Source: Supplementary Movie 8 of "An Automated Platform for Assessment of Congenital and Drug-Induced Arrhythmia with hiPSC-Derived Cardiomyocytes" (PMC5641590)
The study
The authors grow human iPSC-derived cardiomyocytes as monolayers in 384-well plates, load them with a voltage-sensitive dye and film them on an automated microscope to measure action potentials in healthy and patient cells, with and without drugs.

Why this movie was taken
It is an example recording of cells (MyCell) from a patient with long QT syndrome type 3, carrying the F1473C missense mutation in the cardiac sodium channel Nav1.5. No drug or electrical pacing is mentioned for this movie. Single panel. Green is taken to be VoltageFluor2.1.Cl, a plasma-membrane dye that brightens when the membrane depolarises; blue is taken to be Hoechst (nuclei). The methods describe one Hoechst image taken after the time series, so the blue is probably a still overlay. Recorded at 100 Hz with a 20x objective on the IC200 KIC, played in real time; the methods give 6.5 s for 100 Hz recordings. No scale bar or clock.

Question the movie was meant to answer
How does the voltage-dye signal behave over time and across the field in these patient cells?

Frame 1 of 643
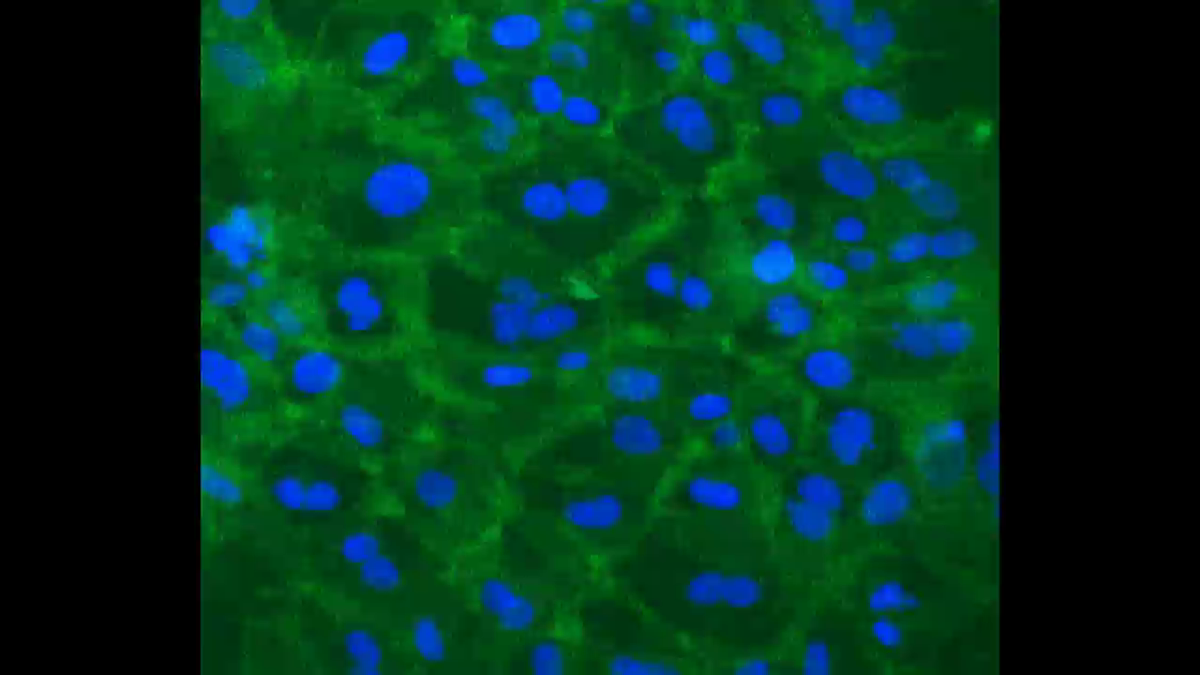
This is a confluent sheet of patient-derived cardiomyocytes, which must pass depolarisation from cell to cell to work as one tissue. In such cells an action potential normally starts when Nav1.5 opens and sodium rushes in. L-type calcium current then holds the plateau and triggers contraction, and potassium currents, chiefly hERG, restore rest. Gap junctions spread the excitation, and immature iPSC-derived cells often fire without pacing because their resting potential is poorly stabilised. F1473C lies in the linker between domains III and IV that forms Nav1.5's inactivation gate; other work ties it to a persistent late sodium current, which would delay repolarisation. The recording asks when the membrane depolarises, for how long, and whether the whole field does so together.

The cells lie in close contact: VoltageFluor outlines many borders as a mesh, strongest where membranes abut or overlap, while thin areas around many nuclei stay dim. Several nuclei sit in pairs within one apparent outline, suggesting binucleate cardiomyocytes, though close neighbours could look alike. A few compact, intensely Hoechst-stained clumps are probably dying cells or debris. The dye signal is modest, perhaps a resting sheet, but brightness also depends on dye loading and membrane amount, so one frame cannot establish the voltage.

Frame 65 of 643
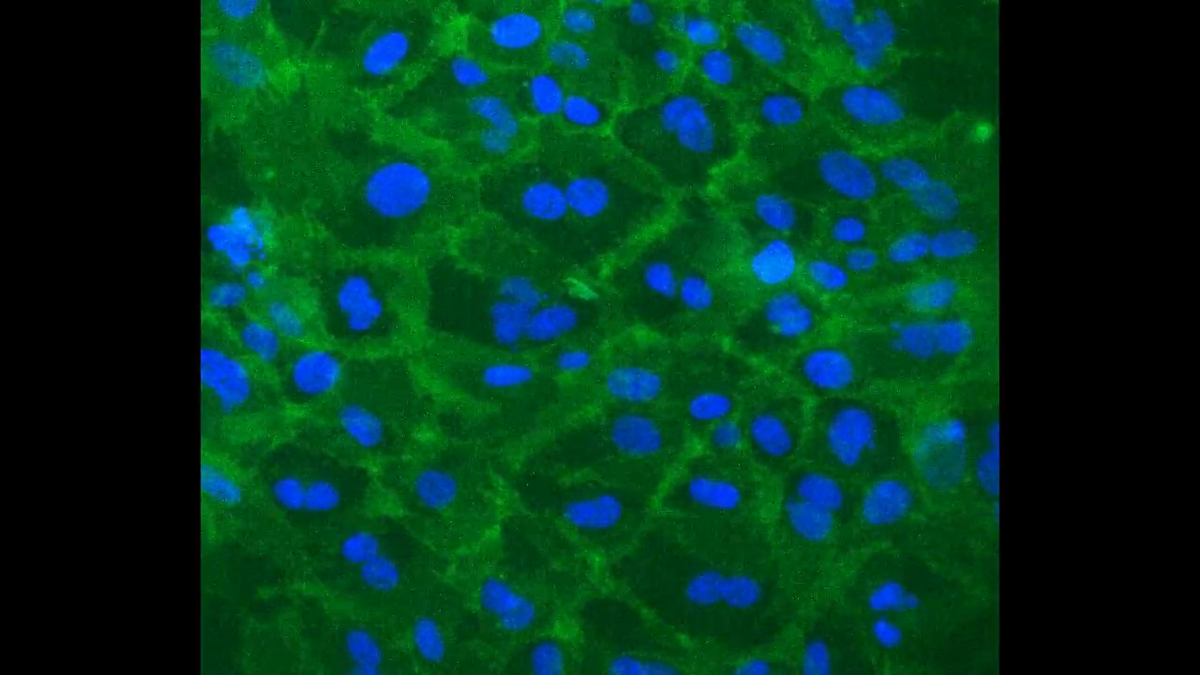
The sheet holds a steady membrane voltage through this first 0.64 s. VoltageFluor creeps upward only while the video encoding settles, over about the first 0.15 s, and then stays flat across the field, with no cell or patch departing from its neighbours. Action potentials in iPSC-derived cardiomyocytes typically last a few hundred milliseconds, so a full beat here should have shown up. The simplest reading is diastole, with potassium conductance holding the cells near rest between spontaneous beats. A flat signal alone could also be a long plateau, a real possibility if F1473C leaves sodium current flowing; only the direction of the next change will separate the two.

The borders also look crisper only because of that settling. It does help the anatomy: the paired nuclei near the centre now lie more clearly inside one continuous dye-outlined border, strengthening the case for a binucleate cell.

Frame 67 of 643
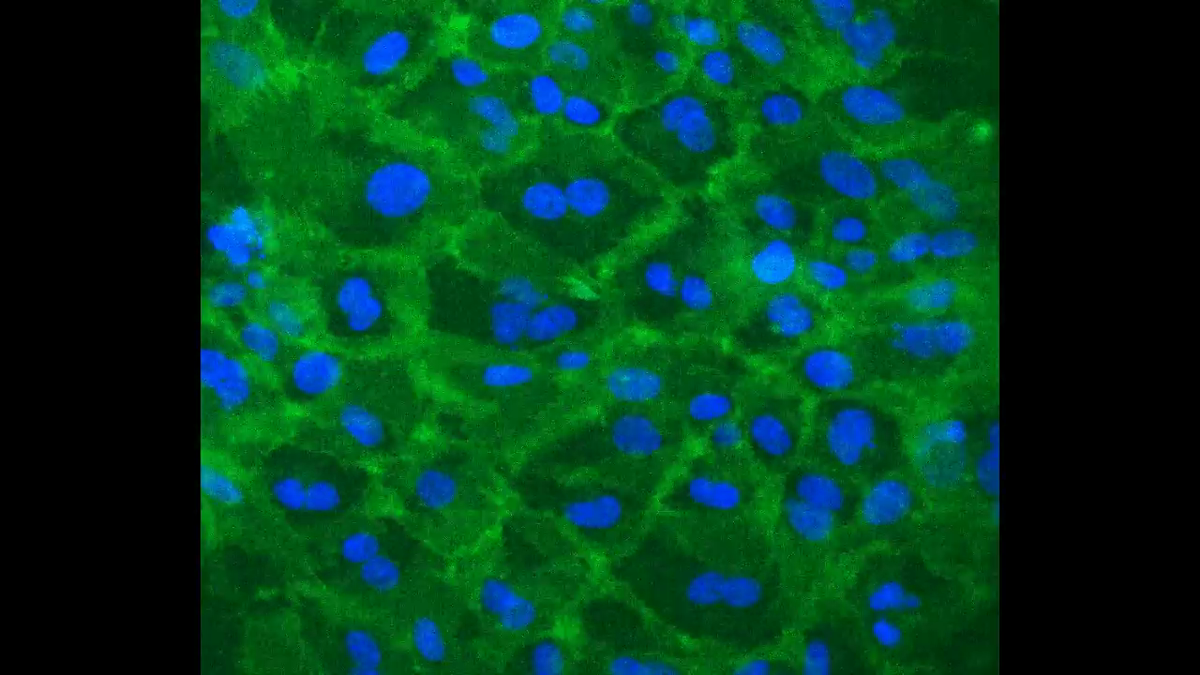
The sheet fires an action potential: within about 20 ms, VoltageFluor brightens along borders and over cell bodies almost everywhere, reporting depolarisation and covering about two-thirds of the rise. Because the signal climbs from its flat level, the preceding pause was diastole rather than a long plateau.

So fast a rise fits Nav1.5 opening regeneratively, with sodium influx driving the upstroke. F1473C mainly disrupts the channel's inactivation and leaves its activation and peak current unchanged in other work (PMC2082660), so a brisk upstroke is compatible with the mutation. L-type calcium current may also contribute, since 10 ms sampling is too coarse to separate the two.

The whole field brightens within the same interval, but not quite equally: one side has already made most of its rise while the opposite side is less than halfway. That spread amounts to a few milliseconds. It could be a wave crossing gap junctions, or the camera reading its rows at slightly different times, so it gives no trustworthy origin. Areas around many nuclei remain relatively dim, probably because they hold less dyed membrane in focus, not because those cells failed to fire. How long the signal stays high will now test repolarisation.

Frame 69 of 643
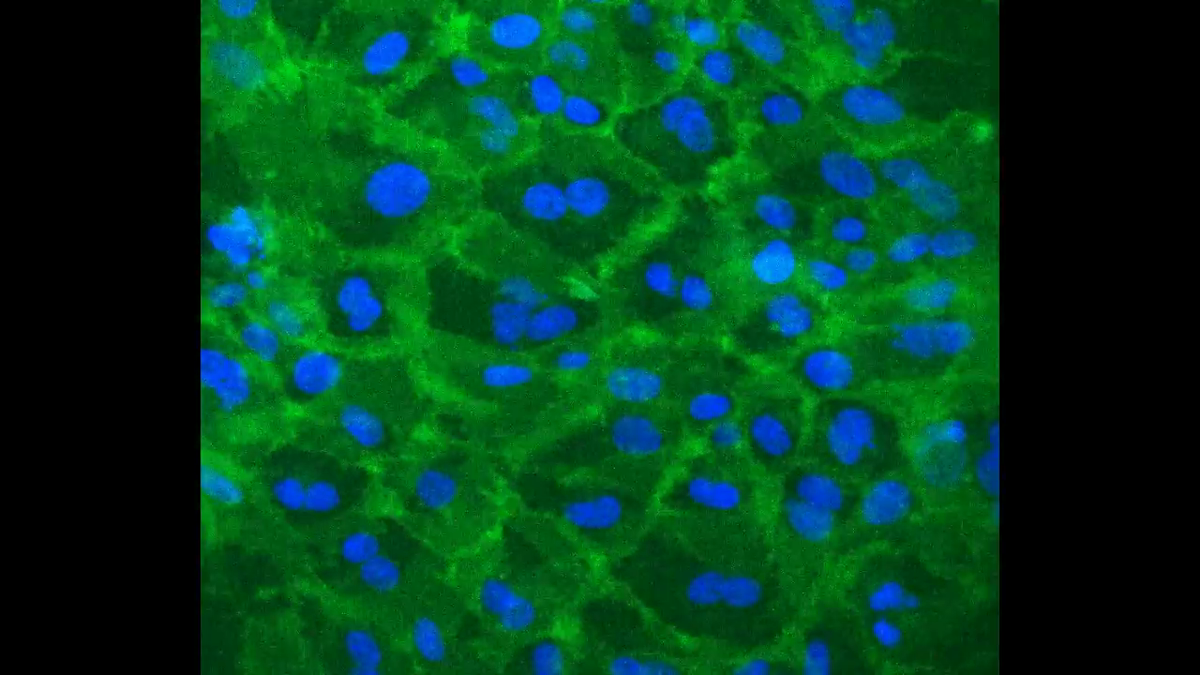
The sheet is finishing its upstroke and stays depolarised. Over these 20 ms VoltageFluor brightens a little more, along borders and over cell bodies alike, and no region has begun to dim. The added rise is much smaller than the initial jump, so the membrane is probably near its peak and entering the plateau. There, in cardiomyocytes generally, L-type calcium current balances the outward potassium currents. Any late sodium current through F1473C would add to the inward side, but its effect would show only as a longer plateau, which cannot be judged yet.

The slower end of the rise tempers my reading of a purely sodium-driven upstroke: calcium current may complete it, or cells may fire a few milliseconds apart, blurred by 10 ms sampling. The dye-outlined borders have not shifted, so there is no visible shortening; contraction normally lags depolarisation while calcium release builds. The nuclei cannot report movement if they are a still overlay.

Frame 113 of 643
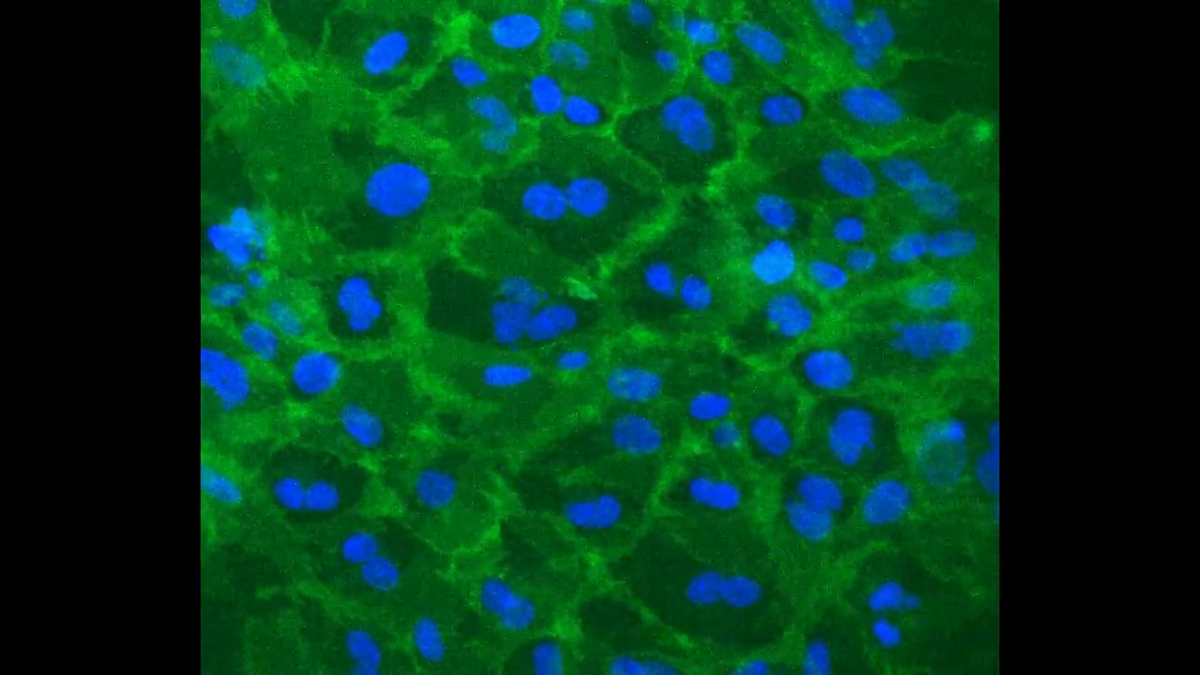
The sheet contracts while its cells hold a sloping plateau. Dye-outlined borders begin to move within about 0.1 s of the upstroke, and cells on opposite sides of the field draw toward one another, farthest at about 0.15 to 0.27 s. The most mobile membrane travels roughly a tenth of the large round nucleus's width, then starts back. The delay fits excitation-contraction coupling, in which L-type calcium entry releases stored calcium and myosin pulls. Nuclei do not follow, as expected of a still overlay.

VoltageFluor peaks about 0.1 s after the upstroke and declines gently, keeping roughly 60 percent of its rise by the end of these 0.44 s. The cells are therefore still clearly depolarised. Bleaching is an unlikely main cause, because the signal held steady before the beat. More likely, waning L-type current still nearly balances hERG and other potassium currents. Persistent sodium current through F1473C would add to the inward side, but a plateau of several hundred milliseconds also occurs in healthy iPSC-derived cardiomyocytes, so a control is needed. No cell stays conspicuously bright as its neighbours dim, so gap junctions probably keep the plateau together as well as the firing.

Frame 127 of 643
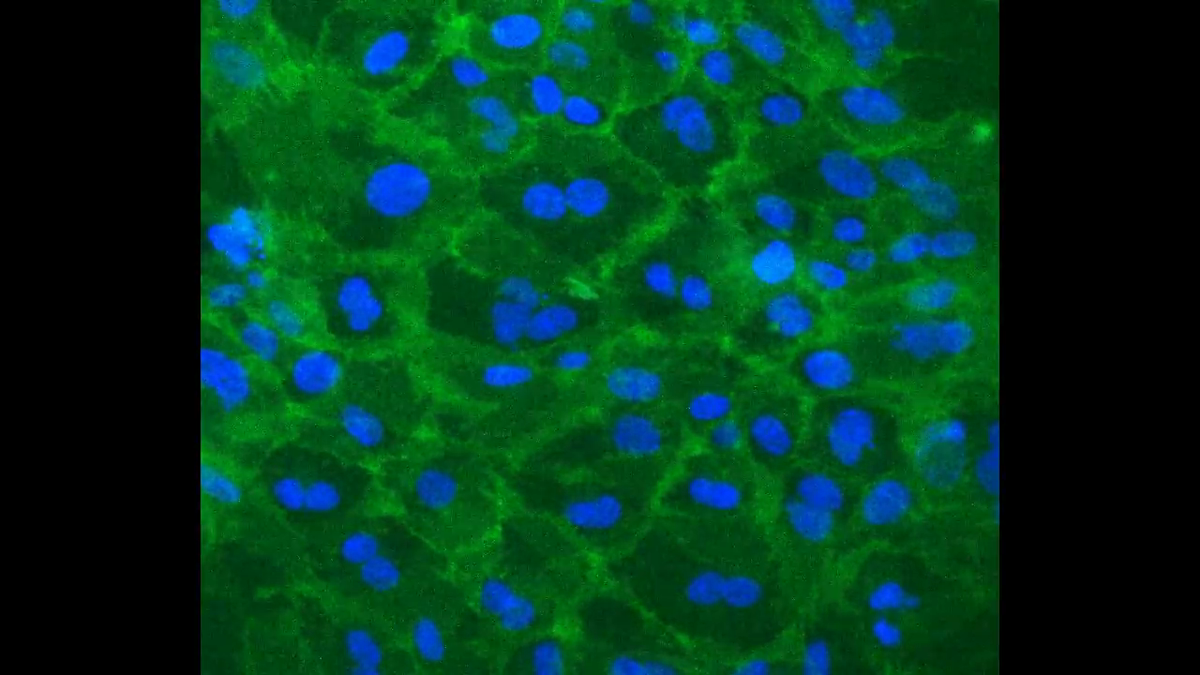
The sheet breaks from its gentle plateau into fast repolarisation. Over these 0.14 s VoltageFluor falls from about 60 to 30 percent of its rise, along borders and over cell bodies alike, and the descent steepens to nearly four times the plateau's slope. The cells pass half-repolarisation about 0.55 s after the upstroke.

This bend is the start of phase 3. As voltage falls, L-type channels close, while hERG channels recover from inactivation and pass more outward current, so repolarisation accelerates itself. IK1 helps in adult ventricular cells. iPSC-derived cells are often short of it, though not in every line (PMC5918194), so these cells may have some or may rely mainly on hERG.

The length of this action potential lies chiefly in the plateau, before the bend. Late sodium current through F1473C would be expected to prolong that part, but so would slow beating or weak hERG current in a control line. The membrane is also sliding back toward its resting position, so the cells relax as they repolarise. No cell lags as a bright island, so coupling probably still holds the sheet together.

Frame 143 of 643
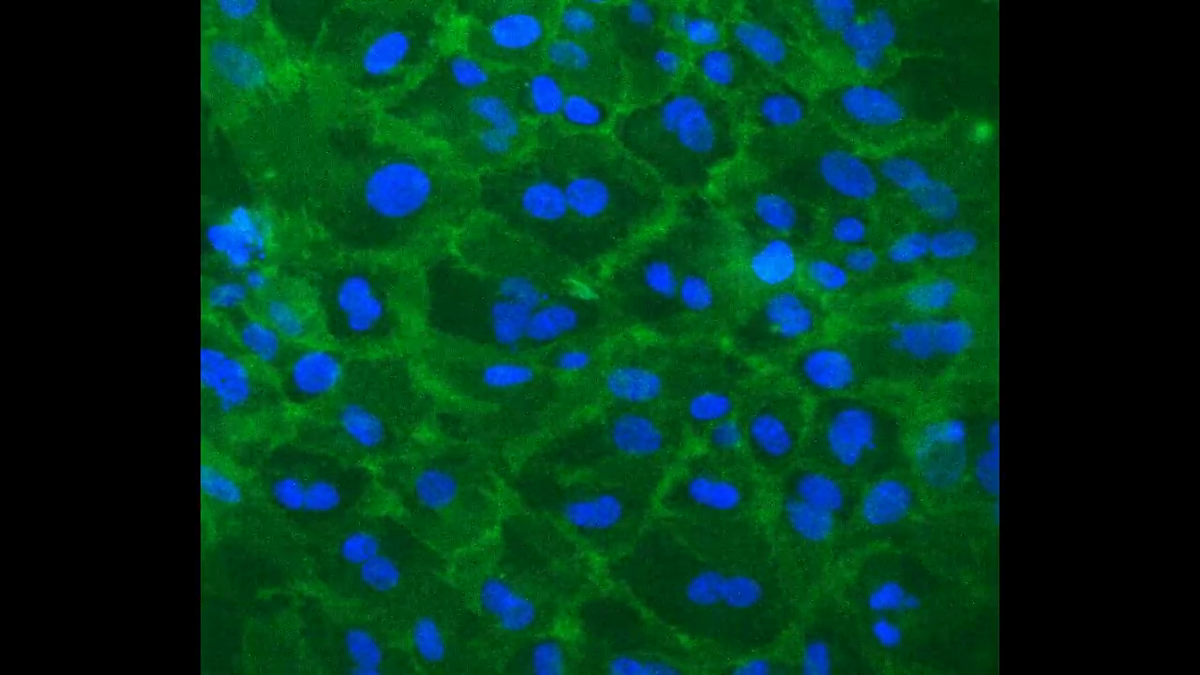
The sheet completes repolarisation. VoltageFluor loses almost all of its remaining rise across borders and cell bodies, steeply for the first tenth of a second and then in a short tail. The membrane is 90 percent repolarised about 0.68 s after the upstroke and close to diastolic voltage by about 0.75 s. Such a tail is expected as voltage approaches the potassium equilibrium potential, where the driving force on outward current shrinks and hERG channels begin to close.

Relaxation runs slightly behind: the borders have returned most of the way but not fully, probably because calcium must still be pumped out of the cytosol before myosin lets go.

The descent stays one-way, with no rebrightening in any cell beyond small changes where membrane moves. An early afterdepolarisation, which prolonged plateaus can trigger in long QT cells by letting L-type channels reactivate, is therefore not visible in this beat. Returning to negative voltage should also let Nav1.5 recover from inactivation, faster than normal for F1473C channels in other work (PMC2082660), making another upstroke possible.

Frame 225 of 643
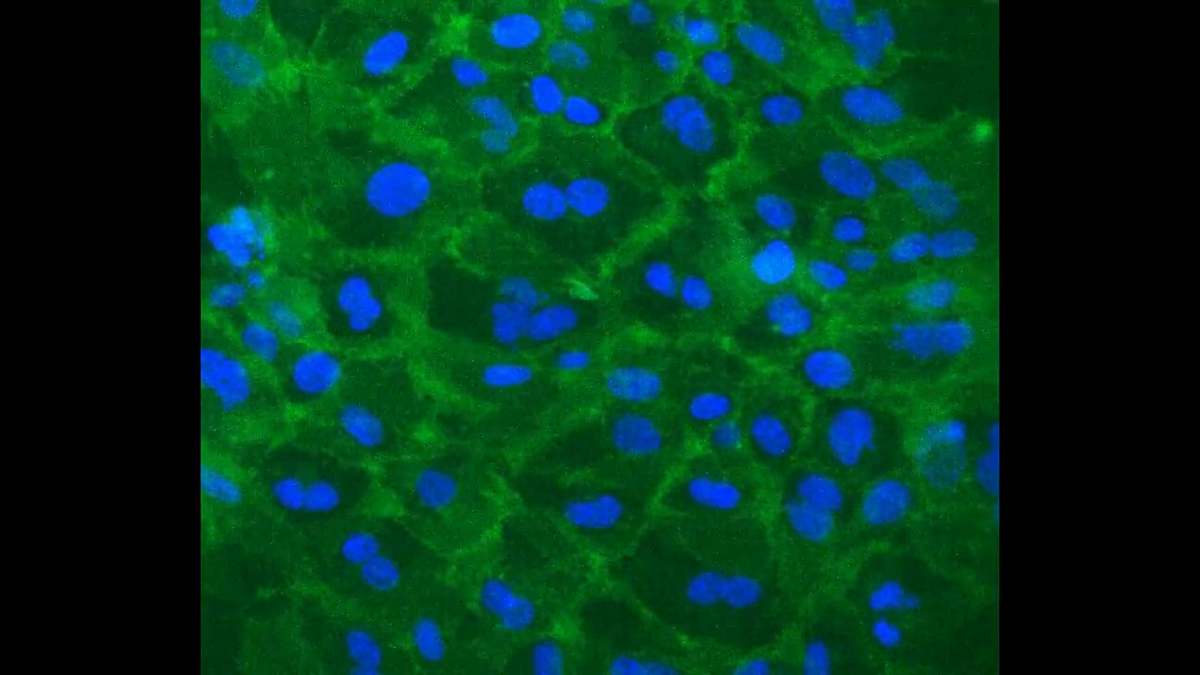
The sheet is now resting in diastole. VoltageFluor shows no upstroke and no isolated flash in any cell over these 0.82 s, and any remaining fade is no larger than the flicker. This levelling-off marks the end of the beat at roughly 0.7 to 0.8 s after the upstroke. It also strengthens the case that the earlier fall was repolarisation, since bleaching would have continued at a similar pace.

Outward potassium current is probably holding the membrane negative while Nav1.5 recovers. No slow diastolic ramp is visible, so any pacemaker drift, from HCN or calcium-driven sodium-calcium exchange current, is either small here or lost in the noise. Nor does a delayed afterdepolarisation appear.

About 1.6 s have passed since the upstroke without another, so this cycle is slower than about 38 beats per minute. Slow beating itself lengthens action potentials, and in LQT3 generally it exaggerates the effect of late sodium current, so a rate-matched control is needed before blaming F1473C.

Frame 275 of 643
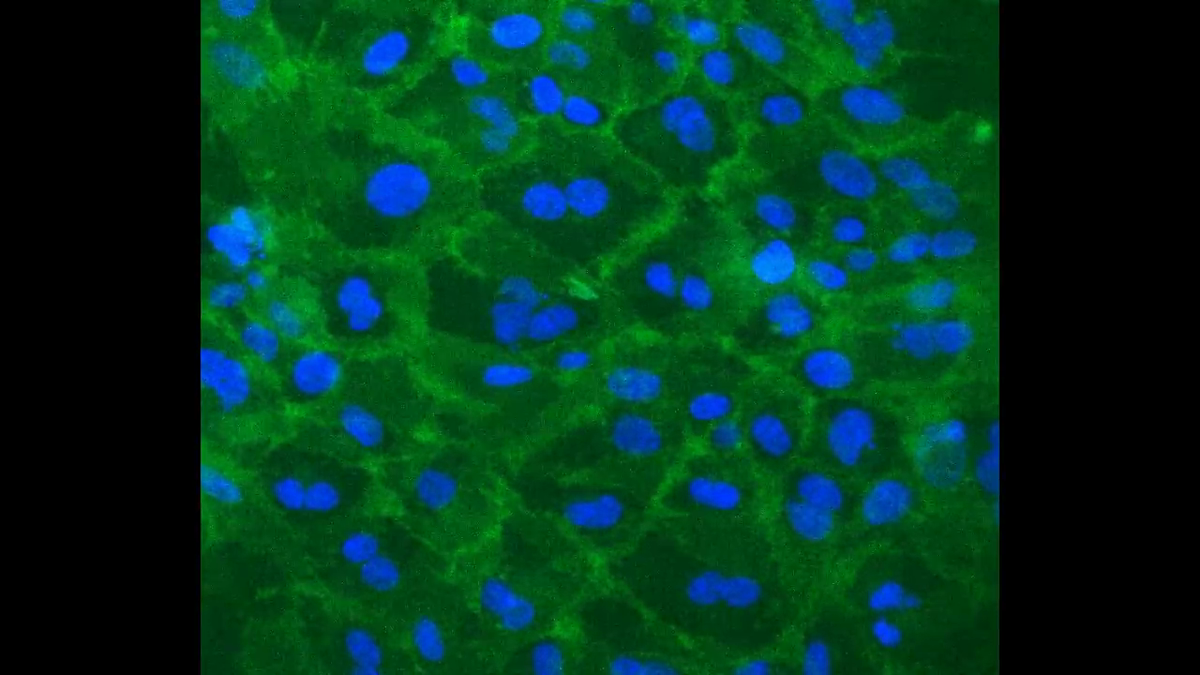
The sheet stays in diastole for another 0.5 s. VoltageFluor shows no upstroke and no cell brightening apart from its neighbours, and an action potential as long as the last one could not have been missed. Averaged over the field, the signal creeps up by only about 1 percent of the beat's amplitude. In the healthy recordings from the same study, by contrast, diastole climbs visibly, to roughly a tenth or more of the upstroke's height, before each beat. These cells therefore show little pacemaker drift, and outward potassium current probably still balances HCN current and any leftover sodium current.

With about 2.1 s since the upstroke, this cycle is slower than about 29 beats per minute. Nav1.5 recovers from inactivation within tens to hundreds of milliseconds at negative voltages in other work, so channel availability is unlikely to be what delays the next beat. More likely, the sheet is waiting, either for some cell to drift to threshold or for a wave from elsewhere in the well. The quiet also leaves no sign of a delayed afterdepolarisation, although one smaller than about a tenth of a beat in a single cell could hide in the noise.

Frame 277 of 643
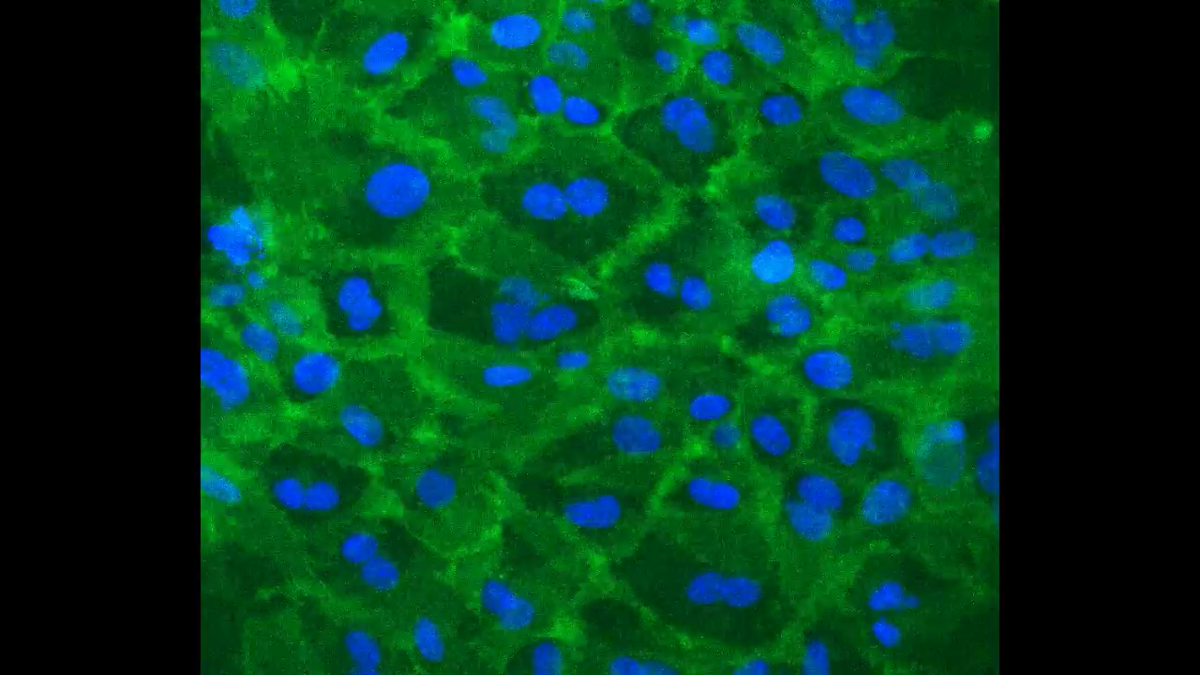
The sheet fires its second action potential: VoltageFluor jumps along borders and over cell bodies almost everywhere within 20 ms, reaching more than four-fifths of its full rise. An upstroke this abrupt, after a nearly flat diastole, suggests that enough Nav1.5 had recovered from inactivation to open regeneratively, with calcium current perhaps helping.

The cells again brighten almost together, so the coupling that carried the first beat still holds. The same broad side of the field is slightly further along, a difference of a few milliseconds that could be conduction or camera timing. Almost no diastolic ramp preceded the jump, whereas the healthy recordings from the same study climb slowly before each upstroke. The trigger is therefore probably a pacemaking region elsewhere in the well whose wave sweeps in, rather than cells here drifting to threshold.

The two upstrokes lie about 2.1 s apart, or roughly 29 beats per minute, presumably spontaneous since no pacing is mentioned. That gives the rate for matching a control, but one interval cannot show whether the rhythm is regular.

